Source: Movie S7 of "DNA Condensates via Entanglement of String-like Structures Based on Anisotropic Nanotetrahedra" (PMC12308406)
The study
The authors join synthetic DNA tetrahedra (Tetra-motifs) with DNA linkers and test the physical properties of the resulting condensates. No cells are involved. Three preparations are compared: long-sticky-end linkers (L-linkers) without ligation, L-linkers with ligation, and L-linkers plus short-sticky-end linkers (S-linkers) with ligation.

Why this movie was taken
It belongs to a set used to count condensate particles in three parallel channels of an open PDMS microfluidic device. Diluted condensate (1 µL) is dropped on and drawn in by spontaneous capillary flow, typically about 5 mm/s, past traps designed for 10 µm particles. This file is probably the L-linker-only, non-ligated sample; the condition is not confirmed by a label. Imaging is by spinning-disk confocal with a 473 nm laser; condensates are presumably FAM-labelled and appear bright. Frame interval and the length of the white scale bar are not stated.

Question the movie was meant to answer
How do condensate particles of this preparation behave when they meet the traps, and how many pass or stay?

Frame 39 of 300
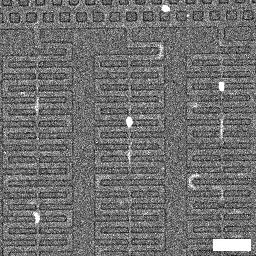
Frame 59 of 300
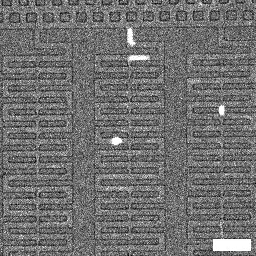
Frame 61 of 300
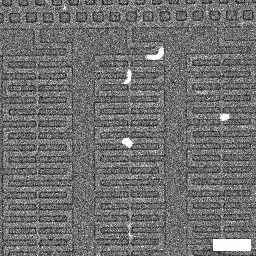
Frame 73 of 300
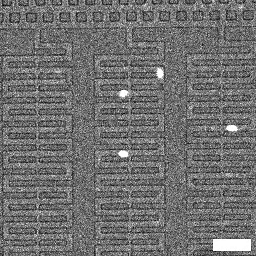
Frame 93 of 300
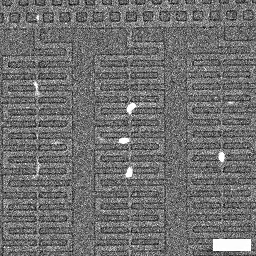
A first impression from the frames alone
Gap crossing time rises very steeply with a small increase in condensate size. In shared gaps the large condensate stalls about seven to ten frames, the follower (projected area about a tenth smaller) one to three, and the leader (about a fifth smaller) about one. Using the same gaps largely excludes a defective trap. A near-threshold response would be expected if driving pressure barely exceeds the force needed to deform a body just larger than the gap. Differences in linker density, stiffness or wall adhesion between individual condensates could also contribute, and would mean the preparation is mechanically heterogeneous.

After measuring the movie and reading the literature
Size alone does not set gap-crossing time
Three blobs of a soft DNA material squeeze through the same narrow gaps at speeds that follow their size, but another blob just as large passes about five times faster than the largest, so size alone does not explain the delay, and whether flow, shape or softness makes the difference is not settled.

What cannot be tested here comes first. Stiffness, height, adhesion and pressure at the gap were not measured, so the reason why like-sized condensates differ stays open.

When soft DNA condensates are carried through narrow traps, what decides how long each is held? The first reader saw three in one channel: the largest stalled, a smaller one paused, the smallest passed at once. A very steep size dependence was suggested.

The observation holds. The largest takes 7-11 frames at seven of seven gaps, the follower 2-3 at five shared gaps, and the leader one, the sampling limit. Corrected for motion blur, the follower is 17% and the leader 28% smaller. In the one loop with no central gap all three travel at 19-22 pixels per frame, so neither total flow nor a faulty trap accounts for the contrast.

A rule based on size alone does not hold. At the start of the movie another condensate of equal projected area crosses two of the same gaps in 2 frames each, where the largest took 11 and 10. In the neighbouring movie a larger condensate crosses in 2-3 frames and a smaller one in 4-9. Thus both comparisons made at matched or reversed size go against it. In both, however, the faster condensate also moved faster round the loop (23 v 19 and 27 v 20), so flow is partly confounded. Size still contributes: all seven condensates below about 270 µm2 in the main movie cross in 1-2 frames, and rank correlation over ten is 0.76. The exponent falls from about 7 to 2.

The threshold idea also needs changing. The design neck is 4 µm, while condensates are about 14-20 µm.

I asked whether shape explains the rest. Among six large condensates elongated ones crossed sooner (-0.93, p 0.017), but this weakens with mean times (p 0.136) or without one condensate (p 0.10), and disappears when smaller ones are included. I do not claim it. In a close-up of the non-ligated preparation a long dim condensate passes while a compact bright one waits (by eye), which suggests individual differences without showing their cause.

The paper reports squeezing, percent trapped and sizes, and credits flexibility over size for differences between preparations. I found no crossing times; the images of Figures S7 and S8 could not be opened. Work on cells and microgels already shows that stiffness, friction and size jointly govern passage. New here are only crossing times for individual condensates. Size- and height-matched condensates, sent singly through one gap at fixed pressure, would decide.

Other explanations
1. Steep law in projected size as a sufficient cause (the reader's): 15%. For: order of 3 of 3 named condensates; main-movie correlation 0.76. Against: T2 and the si_009 pair; exponent about 7 from three condensates, about 2 from ten; most values on the one-frame floor.
2. Flow or pressure, including other plugged gaps: about 5% as cause for the three named (loop speed within 11%); about 30% as main cause of the T2 and si_009 departures, where it is confounded.
3. Unseen height or volume (T2 could be flatter): 25%; untestable, brightness saturated.
4. Defective or sticky traps: 3%; same gaps, LARGE stalls 7 of 7.
5. History: one si_009 condensate takes 17 frames at its first gap, then 2-5, so first-gap conditions or conditioning matter for at least that one. LARGE shows no trend. 15% as a contributor.
6. Tracking error: 2%; the one swap was found and corrected by eye.
These overlap and do not sum to 100%.

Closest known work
Nearest: PMC4585905 (opened at passages): cells in narrowing gaps; passage depends on modulus, friction, diameter and gap, and lines differ more by mechanics than diameter. Same kind of conclusion; differs in object and in using trapping position, not crossing time.
PMC4657056 (opened at passages): microgels in narrow channels; size and rigidity control position, with a critical pressure. Same principle; controlled pressure, hydrogels.
PMC12308406 (source, opened at passages): same device and particles; binary passed/trapped.
PMC10366299 (opened at passages): transit model with a confinement ratio; no steep size law in the passages read.
PMC6592940, PMC10265569: search openings only.
Left as new: only per-condensate crossing times for this DNA material, from two movies.

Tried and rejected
Length/width as a predictor of delay: not robust (mean times p 0.136; without T2 p 0.10; n=10 no relation). A single size exponent (7 or 9 from three condensates, 2 from ten). Area among the six largest: no positive relation (-0.58, p 0.23). Linking through the f109-110 merge (swapped identities). Integrated brightness as volume (saturated). Flow as cause for the named three (speeds within 11%). Wear in the LARGE (no trend). 'Barely larger than the gap' (neck 4 µm). si_010 as a size test. First geometry script failed.

